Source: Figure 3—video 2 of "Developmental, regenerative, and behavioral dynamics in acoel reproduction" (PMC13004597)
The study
The authors describe the reproductive anatomy, growth, regeneration and egg laying of the acoel worm Hofstenia miamia, a hermaphrodite kept in the lab. For the male organs they combine histology, staining of fixed worms and live imaging.

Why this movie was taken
It is part of the basic description of the male copulatory apparatus. It shows the ventral surface of a live worm at the male gonopore, a small opening just posterior to the mouth through which the penis is extended. The dark oval structure in the single grayscale panel is presumably the gonopore; nothing in the frames is labelled. No fluorescent marker or treatment is mentioned, and the image looks like transmitted light (not stated). Worm age, orientation, whether this worm was anaesthetised, frame interval and scale are not given. The file has 228 frames but only about 75 distinct ones, so many are repeats. The whole field may shift, as the worm is alive.

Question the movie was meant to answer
What does the male gonopore look like in a live worm, and what, if anything, moves at its surface?

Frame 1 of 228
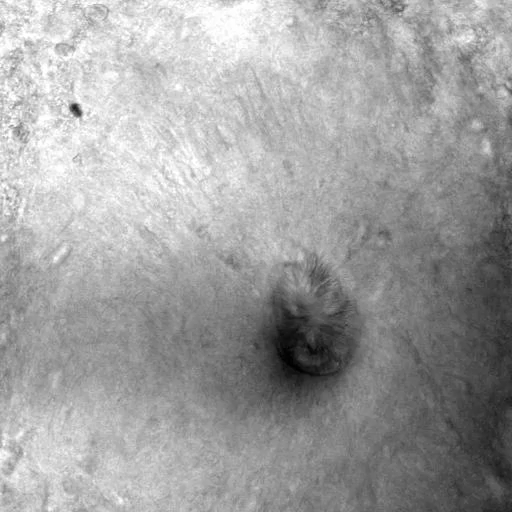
The male gonopore of *Hofstenia miamia* is the outlet of the copulatory apparatus, a small pore in the ventral body wall just behind the mouth through which this hermaphrodite extends its penis. *Hofstenia* has a ciliated epidermis (PMC10163032) over circular and longitudinal body-wall muscle (PMC5662612), and in another acoel, *Symsagittifera*, circular muscles ring the male gonopore (PMC2562460). A companion movie from this study reports beating cilia lining the penis sheath, distinct from those of the epidermis. The pore is therefore probably opened and closed by muscle, while cilia could move fluid and mucus through it. The movie asks what the living pore looks like and what moves there.

At the start no penis clearly protrudes; one frame cannot show whether the pore is at rest. The body wall sinks into an oval pit, shaded because tissue here is thicker or curves out of focus. Fine striations line much of the pit and converge on its interior, most clearly at one end. They could be cilia or ciliary tufts, but pleats of epithelium gathered by muscle would look similar without a label. At the opposite end, a smooth curved lip encloses a crescent-shaped fold, possibly deeper tissue. Rapid beating would favour cilia, slow shape change muscular folds.

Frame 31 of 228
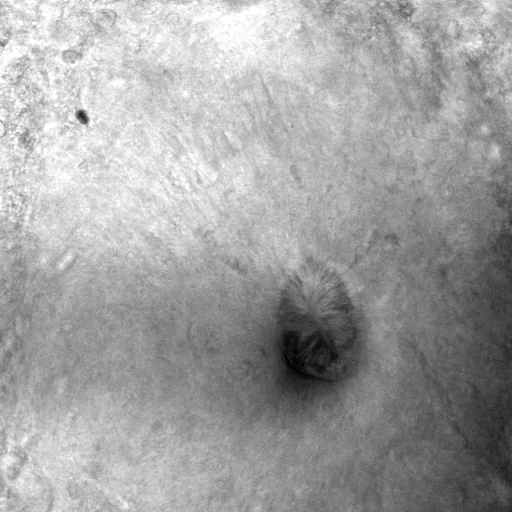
The gonopore's lining is in continual motion without a penis emerging, and cilia now look the likelier source. The striations that converge on the pit clump, splay and tilt so differently that each new image is no more like the one before it than like one much later, whereas streaks in the body wall just outside keep their pattern. The movement is therefore too fast for this recording to follow step by step, which fits beating better than pleats slowly gathered by muscle. Cilia in the penis sheath, reported in this study's companion movie, behave the same way: their texture is new in every image while the surrounding wall persists. Quick twitches of the lining are not excluded.

The crescent I suggested might be deeper tissue is not a fixed structure: the same place shows a tent, broken patches, an oval and a fan in different images. Those shapes could be ciliary bundles crossing, or soft tissue below. The smooth lip keeps its curve, while the border at the striated end shifts with the strands. Pit and wall drift together slightly. Such beating would probably keep fluid and mucus moving through the pore; no particle reports a flow.

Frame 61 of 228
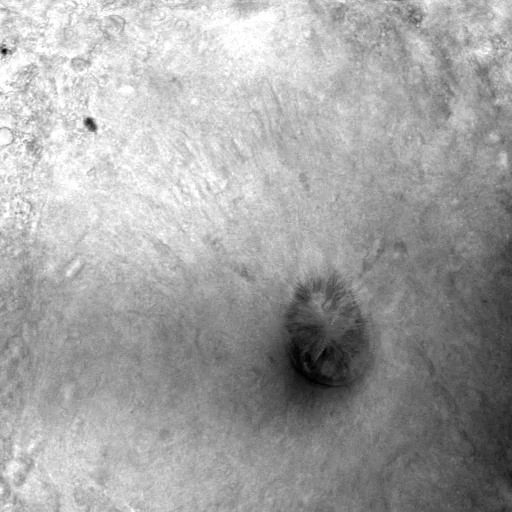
The gonopore's lining keeps moving with no sign of a change in state, and the moving elements now appear to ring the whole pit. Fine strands point inward from nearly all of the rim, including the smooth-lipped end, and at times meet near the centre like spokes. Fans and tents appear at the lip end in several separate images, with different shapes between them, so they are more likely bundles of long cilia gathering and separating than a fixed piece of deeper tissue. Folds moved by muscle underneath are not excluded.

One flank beside the striated end turns pale and loses its dark tufts around the middle of this interval, while the next image shows them back. A group of cilia swinging away and returning would do this.

The surrounding body wall serves as a comparison: its faint streaks keep their pattern and drift together with the pore. The rim shows no sustained widening or narrowing, so there is no evidence of a muscular opening movement, and no penis emerges. This surface view does not show whether the canal below is closed.

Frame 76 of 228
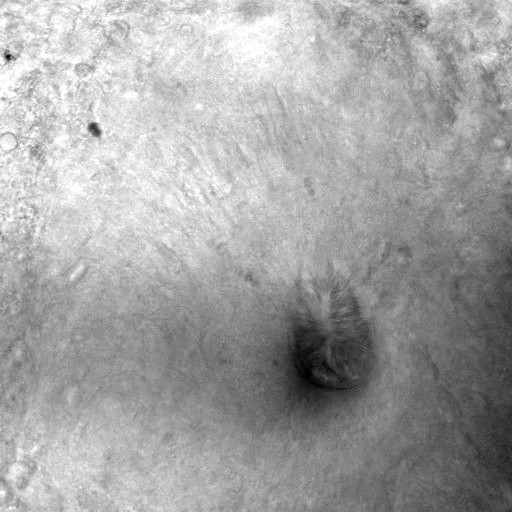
The gonopore stays in the same active state, but its two ends now look different in kind. At the striated end the border itself differs in each image: it comes to a point, splits around a pale notch, rounds off and then frays into a loose fringe, while the smooth lip opposite holds its curve. Tufts of long cilia overhanging that edge would do this as they swing together and part, so the dark border there is probably partly cilia rather than a fixed tissue rim.

By the end of the interval, strands from both sides meet along a pale midline, like a feather, having converged elsewhere in between, and one flank beside the striated end is pale with few dark tufts. The shifting meeting point suggests tufts moving partly independently, although local muscle twitches tugging the edge remain possible. Pit width shows no lasting change, the surrounding wall only drifts, and no penis emerges.

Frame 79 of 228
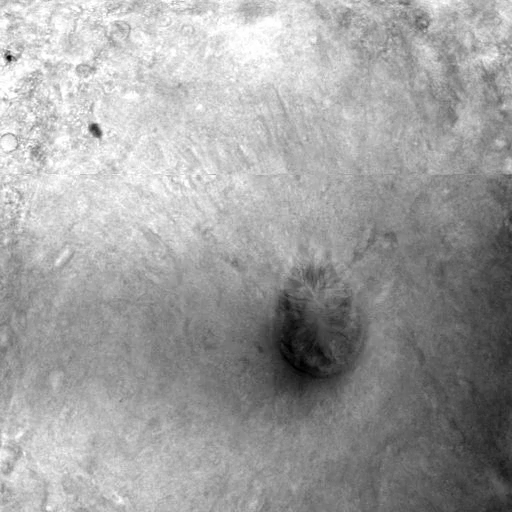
The gonopore's lining is rearranged again while the pore itself neither opens nor closes. At the striated end, the pale midline cleft has given way to a dense central tuft that fans inward. Farther in, strands from the two flanks lie more nearly crosswise, and the pale fold inside the lip is less distinct, with a dark wedge now prominent there. The pit's overall size is similar and no penis emerges, so the change still fits long cilia regrouping, although local muscle action beneath them is not excluded.

The pore's sudden displacement is not a contraction. Beyond a straight seam the body wall continues its slow drift, while everything on the pore's side, near and far, has moved by the same amount without distortion. That fits an image built up line by line while the whole field was stepped, probably by the microscope stage. The lines around the pore were then all recorded after the step. Opposite ends of the pit may also belong to slightly different moments in any image built this way.

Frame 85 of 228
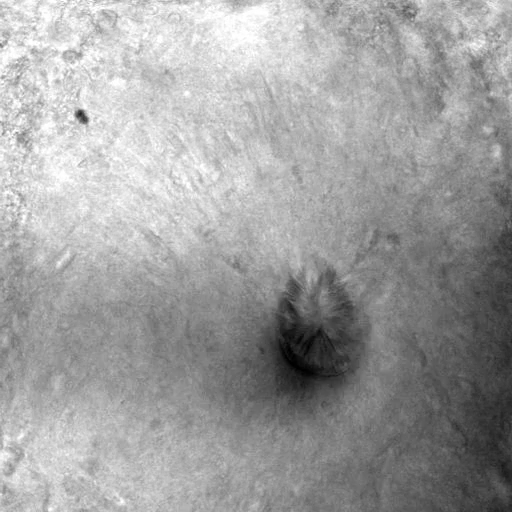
The gonopore's lining keeps regrouping with no opening movement, and both ends of the pit look different in each image. At the striated end, the dense central tuft is replaced by strands parted around a pale centre and then by two dark tufts flanking a broad cleft. At the lip end, the dark wedge is followed by a small tent, then a larger ribbed fan whose apex reaches toward the pit's middle. The lip keeps its curve and the pit's width barely changes, so long cilia converging and separating remain the simplest reading. The ribs could also be epithelial folds drawn up by muscle, since both would look alike here. With the lining new in every image, these views do not show whether the two ends are coordinated.

The surrounding wall now shares the pore's new position throughout and goes on drifting slowly at its former pace. The tissue was therefore carried bodily by a step of the whole field, with no break in the recording needed to explain it. No penis emerges.

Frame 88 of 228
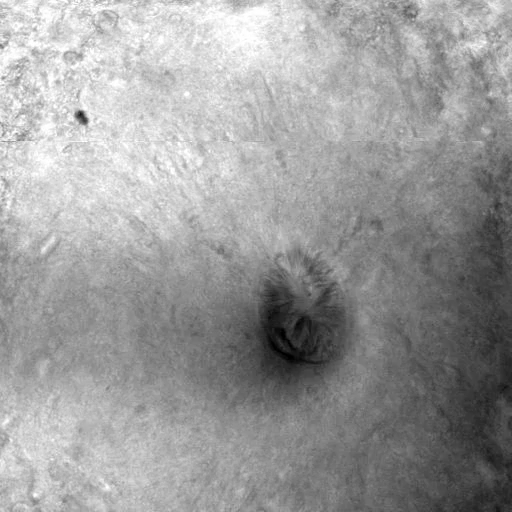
The gonopore stays in the same active state, neither opening nor extending a penis, while its lining is rearranged again. At the striated end, the two dark tufts have given way to a looser fringe of short strands around a pale centre, one of which seems to curl into a hook. At the lip end, the ribbed fan has been replaced by a narrow arch beside separate, curved strands. Bending, apparently separate strands fit flexible cilia or ciliary tufts better than stretched pleats, although the arch could still be a soft fold moved by muscle. The lip keeps its curve and the pit its approximate length and width, so muscle is not visibly reshaping the pore as a whole.

The pore and nearby wall have jumped together across another straight seam, by nearly the same distance and in the same direction as before, back against the worm's slow drift. An operator nudging the stage to keep the pore in view would do this, so the worm itself has probably not moved and this is not a local contraction.

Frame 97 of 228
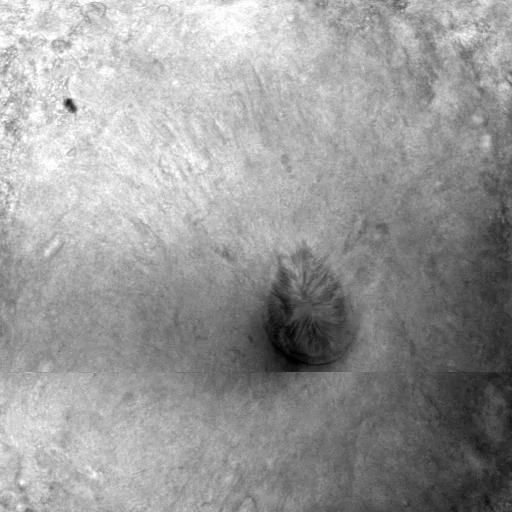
The gonopore's lining is caught in several more arrangements without opening, ending with strands gathered towards the pit's interior from almost all sides. At the striated end, the loose fringe is followed by a rounder edge, then a pale notch flanked by dark tufts, and finally a point with feather-like strands along a midline. At the lip end, the arch gives way to small, indistinct folds before a ribbed fan appears, radiating from near the pit's middle.

The point, notch and fan are broadly like earlier arrangements, and none lasts from one image to the next, so the same moving parts are probably regrouping rather than the pore progressing towards penis extension. Long cilia or tufts remain the likelier source. Muscle drawing the epithelium into radial pleats could also make the rosette, but the lip keeps its curve and the pit barely changes width.

Another seam of the same size lies just beyond the lip, so the offset there is a third step of the whole field and not a body-wall contraction. No penis emerges.

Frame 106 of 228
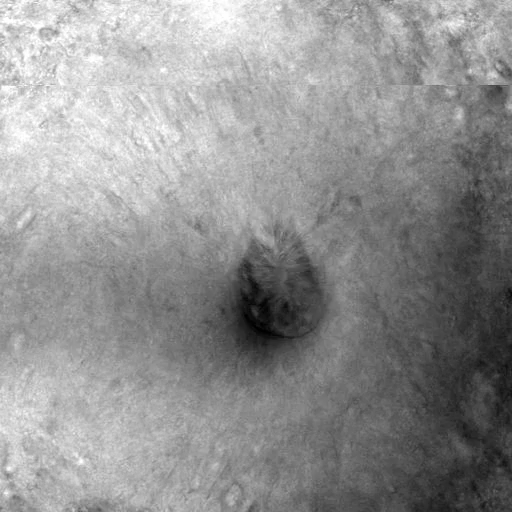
The gonopore's lining stays in motion without opening, and its two ends show different degrees of order. At the lip end, the radial fan is followed by a dark-edged, ribbed tent with its apex near the pit's middle, then by blurred dark patches with no clear strands. Meanwhile the striated end keeps a distinct fringe, rounded at first and finally parted at a pale notch beside a dense tuft, while strands on the flanks lie nearly crosswise. Locally regrouping cilia would produce such a mismatch. It does not rule out a shared muscular pull, because the two ends are recorded at slightly different moments and the lining moves faster than the images follow. The sharp edges of the tent leave room for a soft fold pulled up by muscle, and the blurring could be strands leaving focus.

The lip keeps its curve, pit size varies only slightly, and no penis emerges. The new seam lies well away from the pore and repeats the earlier steps of the whole field, so no local contraction is implied.

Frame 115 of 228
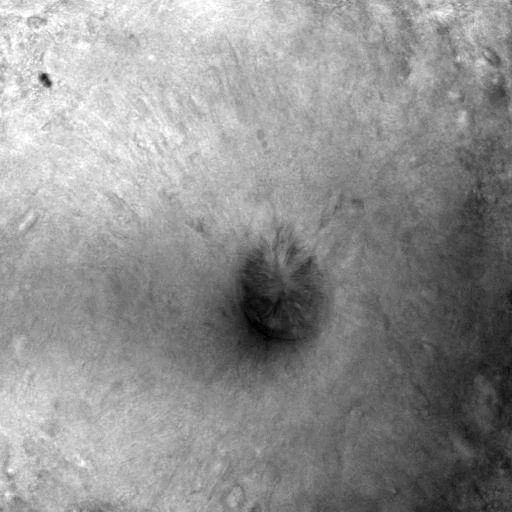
The gonopore's lining shows order again at the lip end without the pore opening, so the blurred patches there were a passing phase. Strands first gather around a pale centre and a small dark wedge forms beside the lip. In the next image a pale, bent band with a dark hollow beside it crosses that end, and in the last, curved strands fan from near the pit's middle. The bent band could be a bundle of long cilia caught mid-sweep or a soft fold lifted by muscle, and its disappearance by the following image fits either.

At the striated end, the fringe opens into separate tufts with pale gaps, and strands from both ends now point to roughly the same centre. That alignment lasts no longer than a single image, so it says little about whether the ends share a rhythm or a pull. The pit's size barely changes and the surrounding wall holds its pattern while the lining is rearranged completely, which favours ciliary movement. The lip looks softer, perhaps from focus, and no penis emerges.

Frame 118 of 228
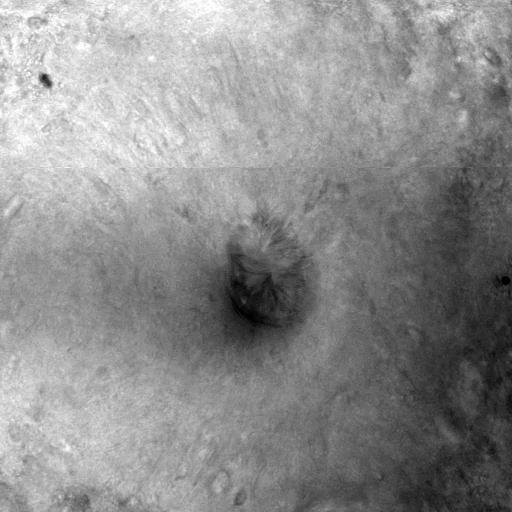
The gonopore's lining becomes lopsided without the pore opening. At the striated end, one flank has lost most of its dark, inward-pointing tufts and looks pale and smooth, with a few long, curved strands sweeping across its inner edge. The opposite flank keeps a dense fringe of short, nearly parallel strands. The same flank was similarly pale at frames 52 and 76, with dense tufts in other images, so this is probably a recurring position of the cilia there and not a lasting loss. They could be at another point in their stroke from those opposite, or have swung out of focus. A muscular pull on one side could also smooth that flank's epithelium, but the lip keeps its curve and the pit its approximate width.

At the lip end, the loose curved strands have given way to a dark-ribbed fan with its apex near the pit's middle, a type of arrangement seen before. No penis emerges.

The pore and nearby wall have shifted together across a seam, another step of the whole field, so this is not a local contraction. The seam lies outside the pit and does not explain its asymmetry.

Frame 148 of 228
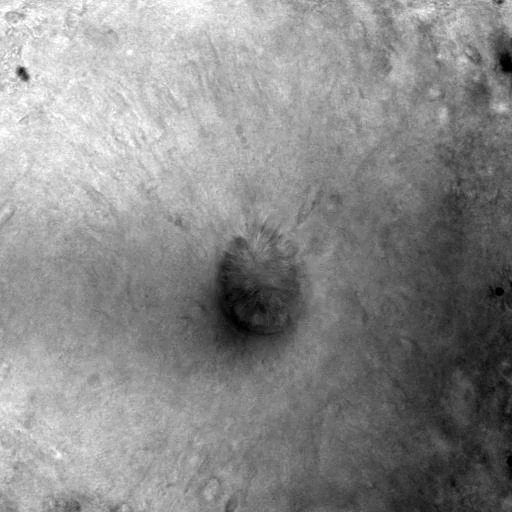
The gonopore's lining alternates between lopsided and balanced arrangements without opening, which is the first sign of a rhythm. The flank that was pale and smooth is dense with inward-pointing strands in the next image, pale again in the one after, dense, then pale once more, up to frame 130; it is pale again at 139. Nearby body wall shows no such alternation. Regular beating seen too rarely to follow would give this repeated swing; rhythmic twitching confined to the lining is a less likely alternative. The true beat rate remains hidden.

Elsewhere the striated end shows a feather-like point, a rounder fringe and, at the end, a pale notch flanked by dark tufts. At the lip end, ribbed fans and broken patches appear before a low arch with short ribs around a pale centre.

A pair of dark streaks in the body wall just outside the striated end keep their shape and spacing from the pore while the strands beside them regroup. Muscle strong enough to pleat the rim would probably tug this tissue too. Another straight seam crosses just outside the striated end at frame 133, again a step of the whole field, this time along one axis only. The lip holds its curve, and no penis emerges.

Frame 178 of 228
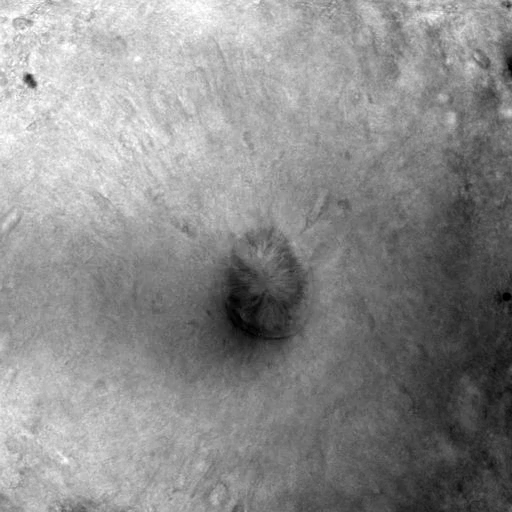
The gonopore's lining keeps regrouping without opening, and its two flanks again fall out of step. Beside the striated end, one flank turns pale while a dense tuft fills the other. The pale flank's deeper part is next seen as a compact block of dark, nearly crosswise strands, and later a pale wedge reappears above it. It is the same flank that cleared repeatedly before, although the strict alternation is less clear now. Groups of long cilia at different points in their stroke would produce this, whereas one ring-like contraction should gather both flanks together.

At the lip end, the low arch is followed by a ribbed tent, loss of definition, another sharply ribbed tent, then broken patches and finally a fan. By the end, strands from nearly all sides radiate from a shared pale centre. This rosette resembles the one at frame 97 in general form, but the strands do not lie in the same places, so it is not an exact return. Local muscular folding of the lining remains possible, but the lip and the streaks outside the pit keep their form as everything drifts slightly together. No penis emerges.

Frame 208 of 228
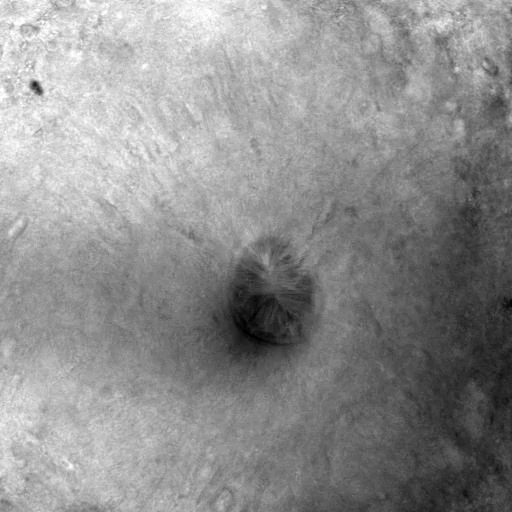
The gonopore's lining goes through further arrangements without opening. The rosette does not last: strands radiate from a pale centre in the next image too, but lie in different places. A pale notch then forms at the striated end and strands on one flank curve together. After a ragged fringe, the flank that cleared repeatedly before turns into a smooth, pale, bent band while a sharply ribbed tent stands at the lip end. Soon afterwards, dense tufts have replaced the band and dark patches the tent. A notch and a fan then appear.

A smooth flank and a ribbed fan also coincided at frame 118, but the fan now appears without the smooth flank. Taken over the movie so far, the flank tends to clear in alternate images while the lip end tends to recur about every fifth, so the two are probably not locked together. Long cilia bending together would explain the band, although a lifted fold of lining is possible. A straight step across the pit in this last view leaves the wall undisturbed, so it may be lining that moved while the image was being built, and its crosswise strands deserve caution.

The lip and the streaks outside keep their form as everything drifts slightly, and no penis emerges.

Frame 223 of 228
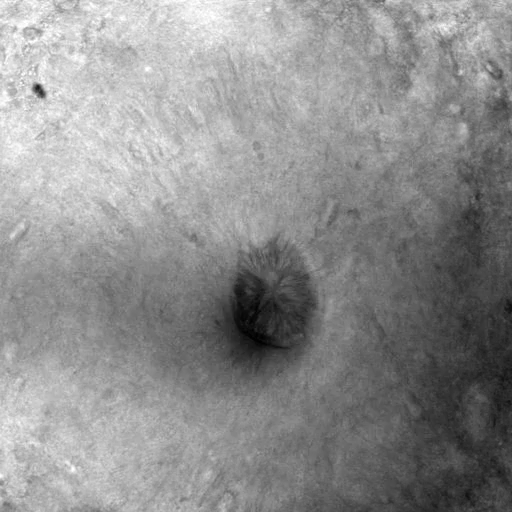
The gonopore's lining is still moving as the movie nears its end, and the pore remains unopened, so the movie shows continuous surface activity rather than progress towards penis extension. At the striated end, the notch is replaced by a ragged fringe of dark tufts, a parted edge, a rounder border over a pale interior, a feather-like midline and finally a frayed fringe. None of these lasts into the next image. At the lip end, the fan loses definition, gives way to a low arch, then reappears. The interval ends with strands radiating from a shared centre, a rosette partly like the one at frame 178.

Neither flank turns fully smooth as the fan returns, which again gives no support for the two being locked together. Long cilia or tufts beating rhythmically, perhaps in partly independent groups, remain the likeliest source, probably stirring fluid or mucus at the opening. Small muscular folds within the lining are still possible, but the lip and outside streaks keep their form and only drift.

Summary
The male gonopore is the ventral pore through which *Hofstenia* extends its penis. Here it is an oval pit with a constantly moving lining, and no penis emerges. Frame interval is unknown, so times are frame numbers. At frame 1, fine strands line the pit and converge inward, facing a smooth curved lip at the other end. By frame 31 they differ completely from image to image, and by 61 they ring most of the pit. A dense tuft at 79, a point and fan at 97, a notch and low arch at 148 and rosettes at 178 and 223 are passing arrangements, not steps towards penis extension. One flank repeatedly turns smooth and pale (52, 76, 118, 124, 130, 139, 151, 196), with dense tufts between, which suggests a rhythm. The lip and nearby body wall keep their form while drifting together. Long cilia or ciliary tufts are therefore the likeliest source, probably moving fluid or mucus; quick muscular folding of the lining remains possible. Jumps across straight seams (79, 88, 97, 106, 118, 133) are near-equal steps of the whole field, probably of the stage, while images were being built line by line. They are not contractions. The last three frames (226–228) hold only a strip of an unfinished image.

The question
The movie answers this partly. It clearly shows the living gonopore as an oval pit with a striated, fringed end and a smooth lip (frames 1, 97, 148, 223). It also shows that the strands lining it move while the surrounding tissue only drifts: successive images of the lining are no more alike than distant ones, whereas streaks just outside keep their pattern. The penis sheath in the study's companion movie, reported to be lined by beating cilia, changes in the same way. No sustained opening is visible. Ciliary beating is the best interpretation, but individual cilia are not clearly resolved, and nothing labels cilia or muscle. Beat rate, beat direction and any flow cannot be determined: the interval is unknown, the beat is too fast to follow between images, and one image joins slightly different moments.

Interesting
First, the pit has two unlike ends. The lip's edge stays nearly fixed, while the border at the striated end wanders several times as far (97, 148). Ciliation or epithelial support may differ around the opening. I am fairly confident of the asymmetry, but not of its cause. Acetylated-tubulin and phalloidin staining, or scanning electron microscopy, would test it, and a worm of known orientation would show which end faces the mouth.

Second, the motion has a hidden rhythm. One flank tends to clear in alternate images, most plainly from 115 to 130, and arrangements at the lip end tend to recur about every fifth image, while the wall does neither. Regular beating sampled too slowly would do this, perhaps with groups of cilia at different rates. Confidence is moderate for a rhythm, low for separate rates. High-speed imaging with tracer beads, with muscle relaxed, would separate ciliary beating from folding and reveal any flow.

Third, faint streaks in the body wall beyond the striated end fan roughly towards the pore and keep their pattern (1, 148, 223). They could be muscle fibres serving the pore, or gland necks. Confidence is low. Phalloidin and mucus stains, then imaging during penis extension, would distinguish them.

